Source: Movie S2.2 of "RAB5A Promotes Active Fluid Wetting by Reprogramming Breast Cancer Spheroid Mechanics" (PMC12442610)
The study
The authors place spheroids of MCF10.DCIS.com human breast carcinoma cells (a model of ductal carcinoma in situ, expressing oncogenic T24-H-RAS) on matrix-coated substrates. They test what raised levels of the endosomal protein RAB5A, expressed from a doxycycline-inducible construct, do to the spheroids' behaviour and mechanics. Control cells carry the empty vector (EV).

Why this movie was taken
It belongs to a set comparing glass coated with different matrix proteins (fibronectin, collagen-I, laminin); this one is collagen-I. Left: an EV spheroid. Right: a RAB5A-expressing spheroid. The paper calls the imaging brightfield; there is no fluorescent marker. Spheroids were usually made from about 250 cells and, after seeding, left at least 30 min before imaging. The printed clock runs from 0 to 1200 min; with 121 frames this is about 10 min per frame. Scale bar 100 µm.

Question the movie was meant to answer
How do the EV and RAB5A-expressing spheroids behave over time on collagen-I, and do they differ in shape, area covered, cell movement or cohesion?

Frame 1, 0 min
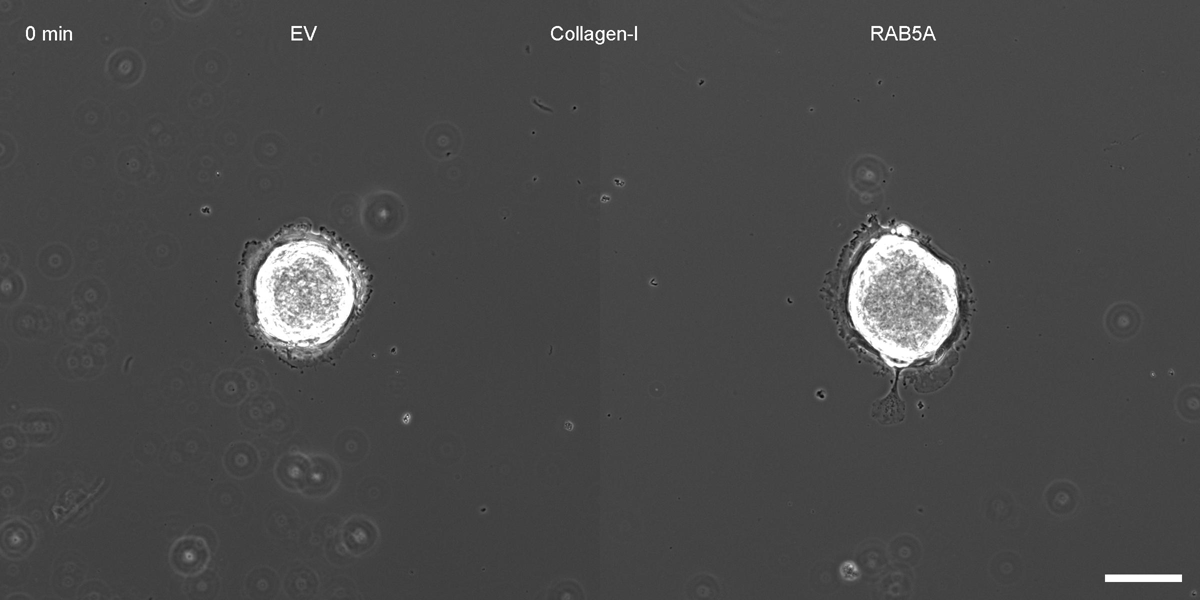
Each spheroid is a ball of roughly 250 carcinoma cells held together by cadherin junctions and cortical actomyosin tension, now resting on collagen-I, which epithelial cells grip mainly through integrins such as α2β1. What follows is a contest: cell-substrate adhesion and lamellipodial traction pull the cells outward, while cohesion and tension keep the ball rounded. If traction wins, the aggregate spreads like a wetting droplet, or sheds single cells if junctions fail. RAB5A drives early endosome formation, and so affects the turnover of receptors, integrins and junction proteins. In jammed epithelial monolayers, raising it is known to restart collective, flowing motion; here the test is whether it changes how a three-dimensional aggregate spreads and holds together.

Both spheroids have already attached and begun to spread, as expected after at least 30 min of settling. Their cores are still thick, multilayered and strongly refractile, about 140 µm across in EV and slightly larger and less round in RAB5A. Around each, the basal cells extend a thin, ruffled skirt onto the collagen. One RAB5A cell reaches further, its fan-shaped front joined to the core by a narrow stalk. With one spheroid per condition, these small starting differences can't yet be credited to RAB5A.

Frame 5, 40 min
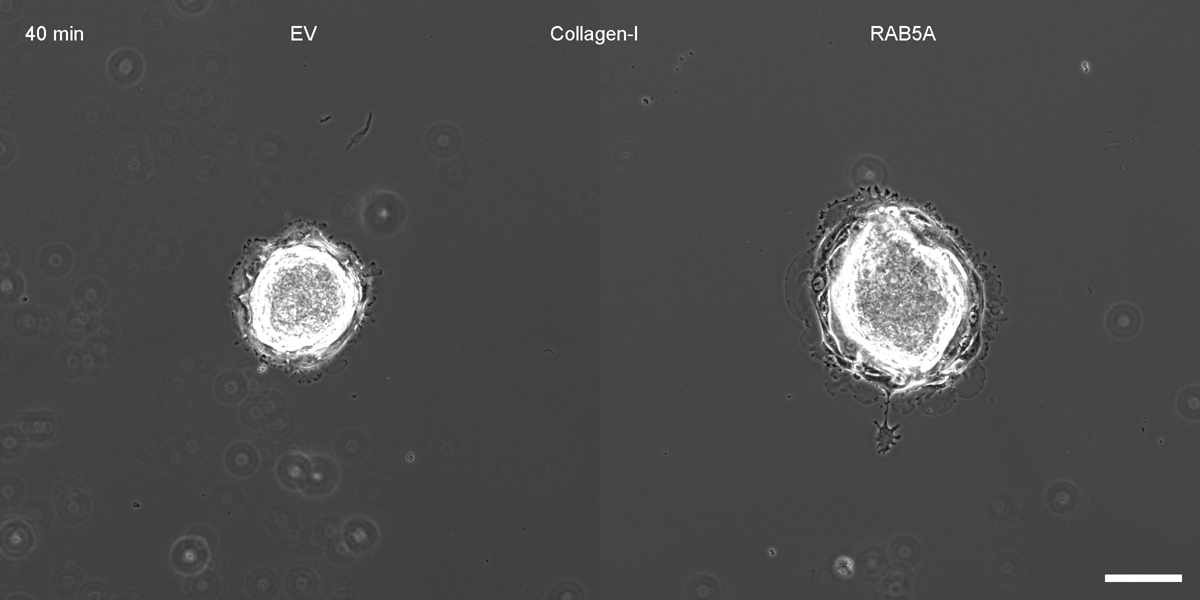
The RAB5A spheroid is now wetting the collagen, while the EV spheroid stays close to its starting state. In RAB5A, the contact footprint widens steadily in all directions, from about 190 to 280-290 µm across. EV gains only about 15 µm, and its rounded core barely changes. Forty minutes is too short for division to account for this, so the RAB5A cells must be flattening and moving from the ball into the contact zone.

Individual rim cells become resolvable between core and edge, many stretched along the circumference, as if pulled along a shared contractile margin. Ahead of them, broad thin lamellipodia push out, probably through Rac-driven actin assembly. RAB5 trafficking has been linked to Rac, though in one study RAB5C, not RAB5A, was the isoform tied to Rac1 activation [PMC3938722], so RAB5A's route here is open. The core itself widens and turns angular, suggesting that deeper layers yield too.

The outlying RAB5A cell moves outward, but its fan narrows to a small spiky front, still tethered: so far the edge advances without shedding cells. Faster settling or better initial attachment could still explain part of the gap.

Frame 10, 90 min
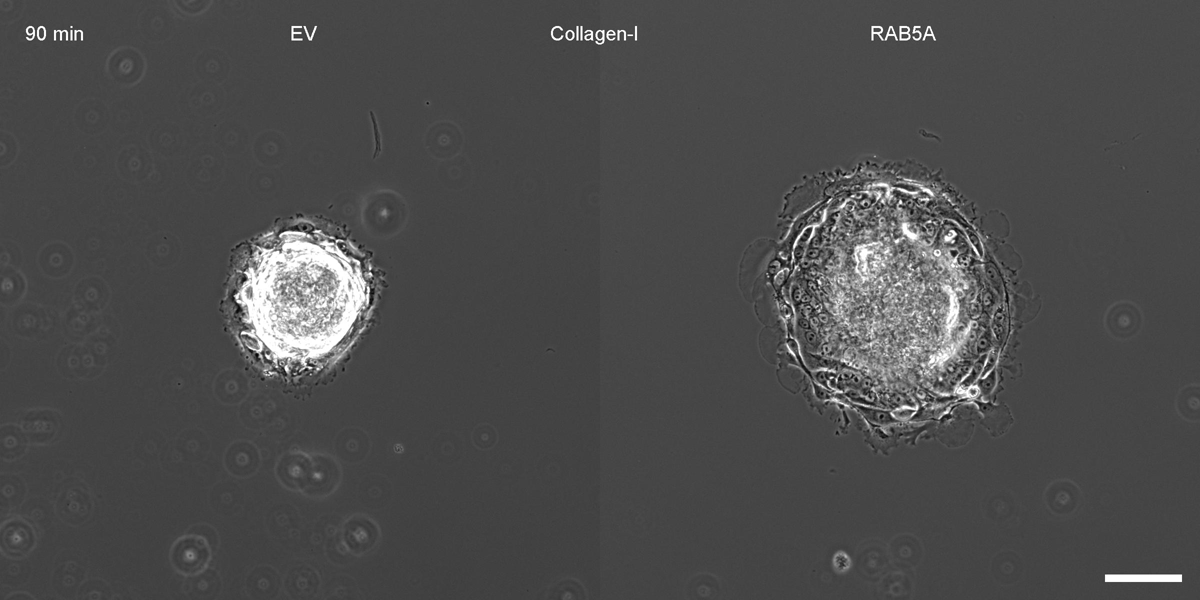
The RAB5A spheroid is collapsing from a ball into a low, cohesive dome, so its deeper layers are yielding along with its rim. The steep, refractile wall around its core fades from about 60 min, first on one flank, and by 90 min only an arc remains opposite. That loss of edge halo reports a shallower slope, with a still-thick centre. Cells with visible nuclei now form a widening sheet between core and margin, probably fed by cells moving down from the core as well as by flattening.

The footprint grows from about 280 to 370 µm, each edge advancing nearly 1 µm/min. The circumferentially stretched cells move outward as an unbroken border behind the lamellipodia, and the advancing margin catches up with the outlying cell: cohesion holds while the tissue flows.

EV widens by only 15-20 µm and keeps its steep core, so surface tension or internal resistance probably still outweighs traction. The widening gap makes a mere head start less likely, though better adhesion could still contribute.

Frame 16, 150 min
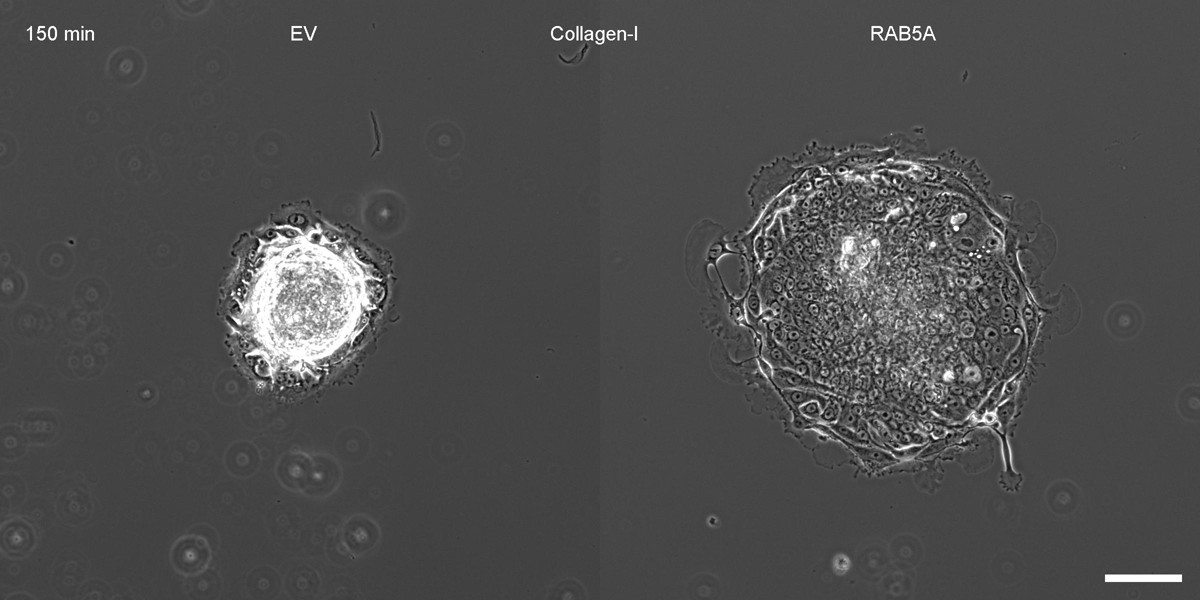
The RAB5A spheroid is completing its change from dome to broad, nearly flat sheet, with its deeper cells joining the layer on the collagen. The last refractile arc of the core wall fades by about 120 min, and nucleated cells become visible inward until only a hazy, probably multilayered centre and a small bright mound remain. The main footprint grows from about 370 to 460 µm, still roughly 0.7-0.8 µm/min per edge.

Tension now shows at the margin. Border cells form straight or slightly concave segments between anchoring points, consistent with a shared actomyosin cable. One front cell draws out a long stalk, while another pulls away from the border, opening a cell-free gap bridged at both ends. Both stay tethered, so junctions stretch but hold.

EV is also spreading, only slowly: its skirt widens by roughly 20-40 µm, and radially stretched cells emerge at the base of its intact core. Its cells can therefore adhere and pull, strengthening the case that the core's resistance to flow limits spreading, although weaker traction remains possible.

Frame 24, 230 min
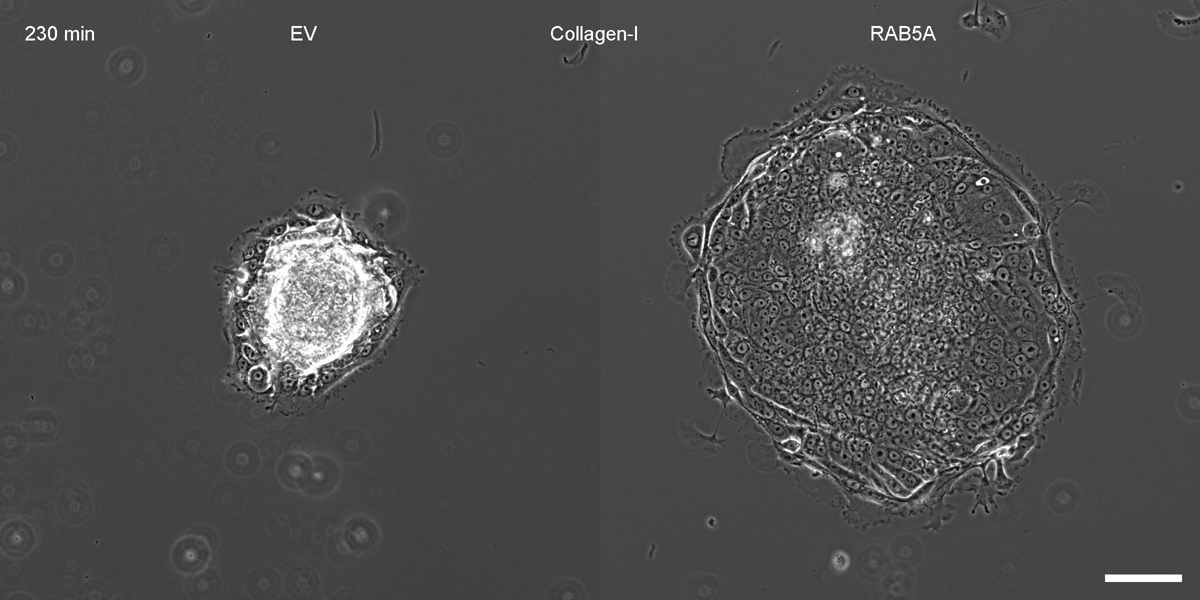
The RAB5A tissue keeps spreading as one sheet while its remaining upper layers drain into it. The footprint grows from about 450 to 510-615 µm, most along one axis, with edges advancing about 0.6 µm/min on average. The central mound broadens and fades, and nuclei resolve across more of the interior, though a hazy strip is probably still multilayered. Some cells behind the margin become very broad and flat, so individual spreading as well as cell supply enlarges the area.

Cohesion recovers where it was strained. The gap at the border closes by about 180-190 min, leaving the outlying cell docked on the margin, and the long stalk shortens as the sheet approaches it. The contractile border stays nearly continuous, yet some nucleated cells now sit ahead of it. Thin crescents about 60-75 µm wide also lie beyond the edge. They contain no clear nucleus and remain tied to border cells by fine threads, so border cells are probably drawing out lamellae that nearly pinch off, rather than escaping.

EV widens by only about 20-30 µm; its core base becomes broader and less regular but stays thick, so it is yielding very slowly.

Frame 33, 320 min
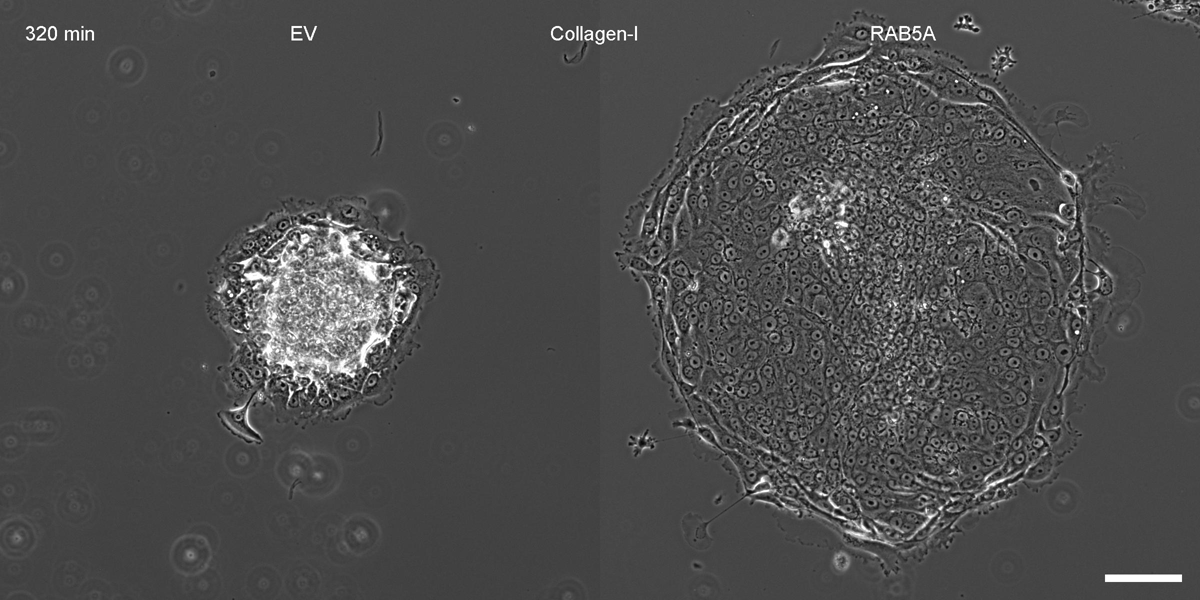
The EV core is now starting to yield, and a single front cell pulls out first. Its unbroken refractile wall fragments by about 300-320 min, the core base broadens, and nucleated cells fill a wider skirt. The contact zone widens by about 30-45 µm, slightly faster than before. One large rim cell stays in the skirt until about 280 min, then polarises: within 30-40 min it forms a crescent lamellipodium and crawls out, leaving a thin tail still attached. EV cells can therefore generate strong traction, so the core's resistance more likely limits spreading.

The RAB5A sheet grows from about 510-615 to 645-715 µm, about 1.4-fold in area, at about 0.6 µm/min per edge. The hazy strip resolves further into nucleated cells as upper layers spread out. The mound breaks into rounded cells, one of which separates over the sheet, perhaps loosely attached or dying. Elongated border cells stack in several rows, and one border process stretches into a long thread without breaking. Another crescent, drawn far out on its thread, collapses by about 310 min to a small spiky remnant, so it carried lamella but no cell body.

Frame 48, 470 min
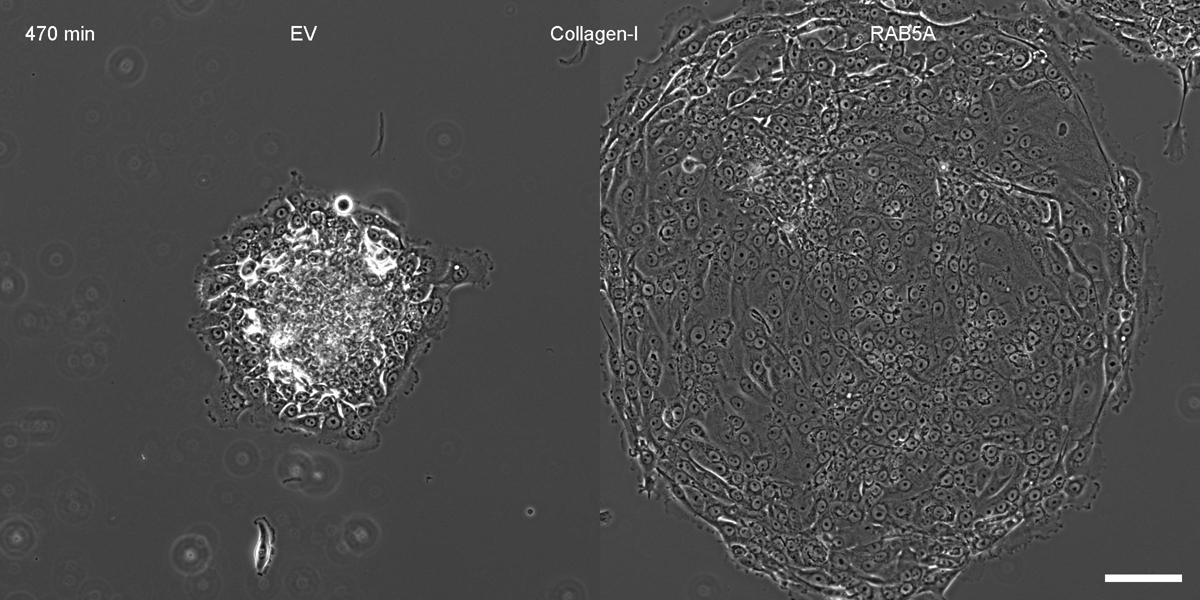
The EV spheroid is now loosening from its base outward, and it loses the first clearly escaping cell. The front cell's tail snaps between 340 and 370 min; freed, it takes a crescent, keratocyte-like form and crawls about 1.5-2 µm/min along a curving path. That is several times the edge speed of its parent, so EV cells are motile on collagen but mostly held by the mass. The core wall breaks into bright patches and more nucleated cells enter the skirt, yet the footprint widens only about 30-55 µm. One broad rim cell rounds up by 440 min, probably for mitosis, though death is possible.

The RAB5A sheet outgrows the field, so its full area can no longer be measured; its visible flank still advances about 0.5 µm/min, a little slower than before. Its mound largely disperses and nuclei resolve almost throughout, approaching a monolayer. With the stored upper layers nearly spent, further growth probably relies on cell flattening, migration and division. The elongated border stays continuous and sheds no clear cell.

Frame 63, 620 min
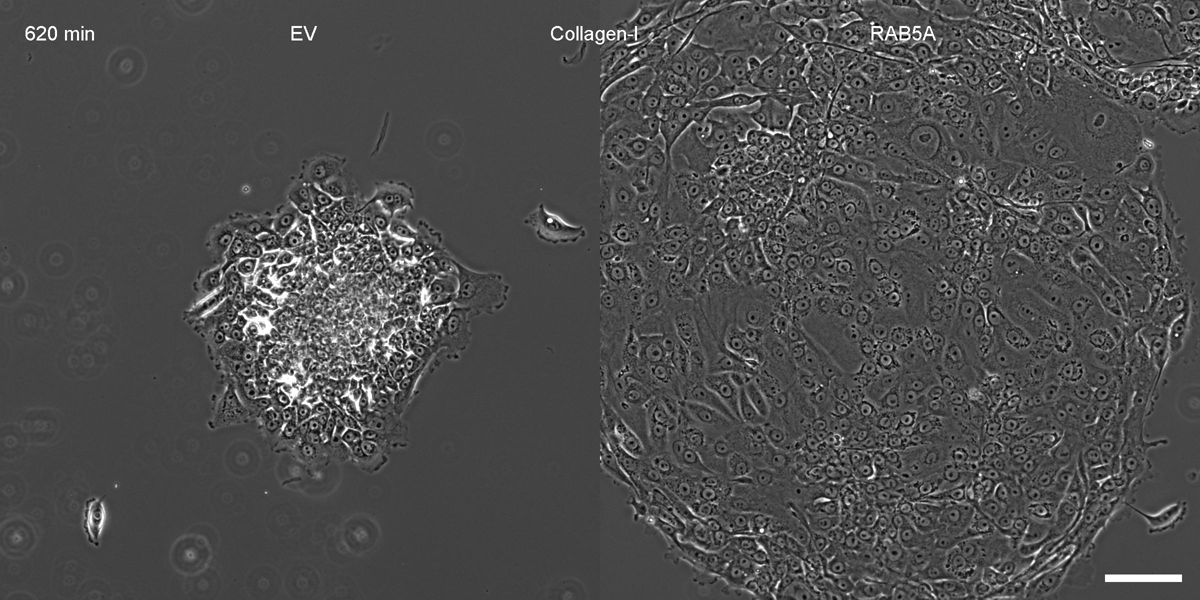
The EV spheroid keeps loosening while losing cells one at a time. The front cell on its flank draws out a thin tail from about 490 min and is free by 550. It then crawls at roughly 1.5-2 µm/min and turns. A neighbour fills the vacated site with a new lamella, so this rim spot probably favours outward traction. The earlier escapee curves back toward the spheroid until about 510 min, then wanders off without rejoining. The rounded rim cell elongates at 480 min and forms two lobes by 490; two spread, nucleated cells occupy its place by 530-550 min. It therefore divided rather than died. More polygonal outlines emerge around the hazy core, yet the footprint gains only about 35 µm.

The RAB5A sheet slows to about 0.3 µm/min at its visible flank, as expected once its upper layers are spent. Interior cells broaden, some becoming very large and flat. It also abuts neighbouring tissue, presumably another spheroid, which may restrain it there.

RAB5A cohesion is not absolute. A broad, nucleated border cell on the open lower flank opens a gap behind itself at 600 min, tears away along both sides by 610 and crawls out as a crescent by 620, held only by a thin tail, much like the EV front cells.

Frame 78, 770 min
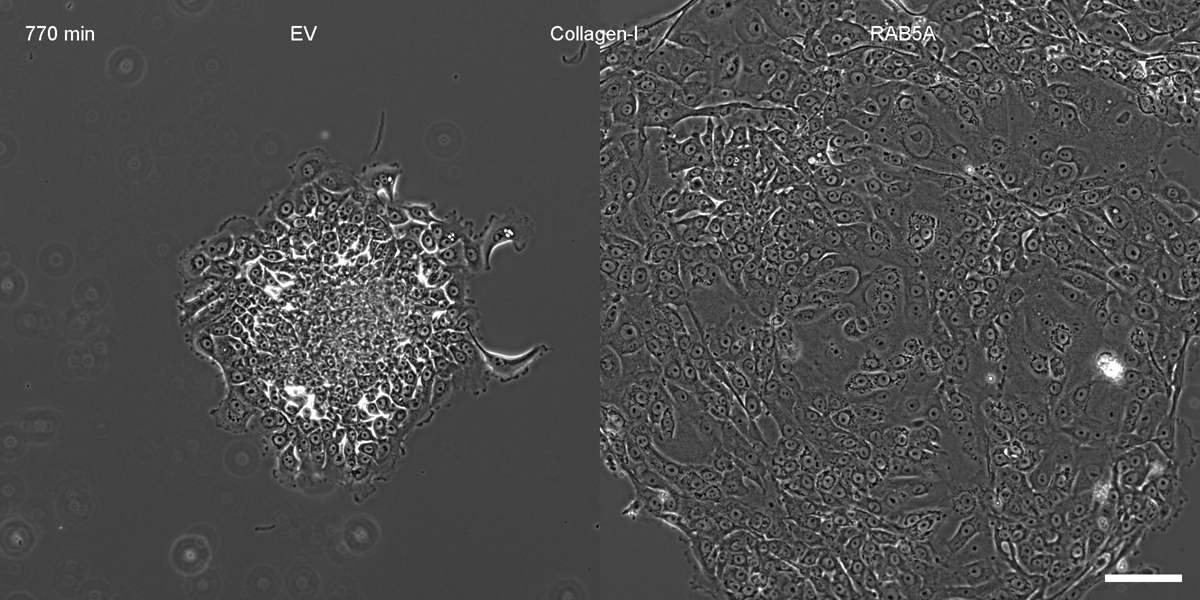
The EV spheroid keeps yielding slowly while its rim leaks motile cells, and escape again begins at the same flank site. The replacement front cell holds a broad attachment there until about 720 min. By 740 its sides turn steeply concave, and by 770 only a thin tail holds it, so the junctional link is narrowing faster than the tissue can follow. Another rim cell partly withdraws from its neighbours around 720 min, then respreads without leaving. The first escapee leaves the field by about 700 min. The nearby one turns repeatedly, brushes the flank cell with a trailing process around 690 min, and ends touching the rim, so detachment may be reversible, though contact alone doesn't show a new junction. Polygonal cells fill more of the flattening periphery, but the footprint gains only about 20-40 µm.

The RAB5A front cell completes its escape: its tail lengthens until 640 min, is gone by 650, and the cell crawls out of the field by about 670. The border behind it seals with new lamellae. The sheet advances unevenly: its lower open flank moves about 0.3 µm/min, while the opposite lower border nearly stalls. Its packed patch loosens as interior cells shift, so flow continues despite confluence. Bright rounded material appearing over the sheet is probably dying cells or drifting debris.

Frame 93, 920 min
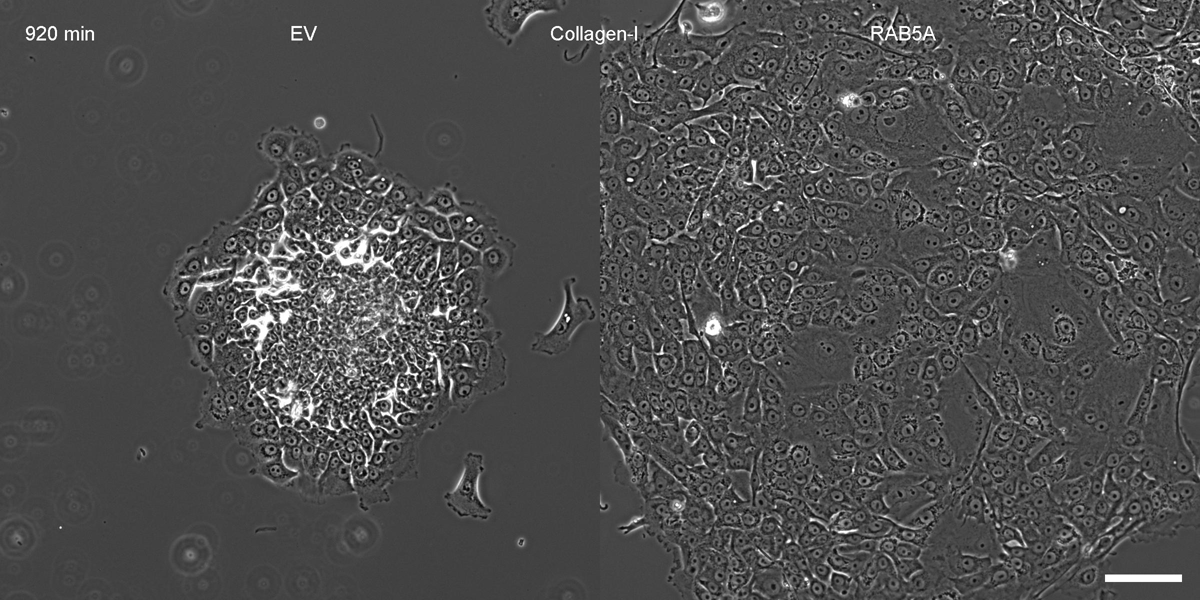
The EV spheroid releases two cells while its core still yields only slowly, so escape again outpaces collective flow. The earlier escapee, recognisable by its bright vesicles, is joined to a rim cell from about 780 min and draws out a tapering link to it by 820-840, which suggests real adhesion. It is free again by 850, so this contact lasted about an hour and gives little support to my idea that detachment is reversible. The flank front cell loses its thin tail between 860 and 870 min and crawls off at about 1 µm/min, turning as it goes. Broad rim lamellae then occupy the vacated flank. A cell beside the hazy core rounds and splits into a bright pair by 790-810 min, so division is adding cells near the core as well. The footprint widens by roughly 25-35 µm, but bright clefts and a hazy centre persist, so the core is probably still multilayered.

The RAB5A sheet nearly stalls at its visible edges: both lower borders creep forward by only about 0.1-0.2 µm/min, and a cell-free wedge remains in the lower open corner. Its packed patch loosens further among rearranging nucleated cells, consistent with continued fluidity. Bright bodies over the sheet shift abruptly, favouring loose, probably dying cells or debris. I see no clear escape within the field.

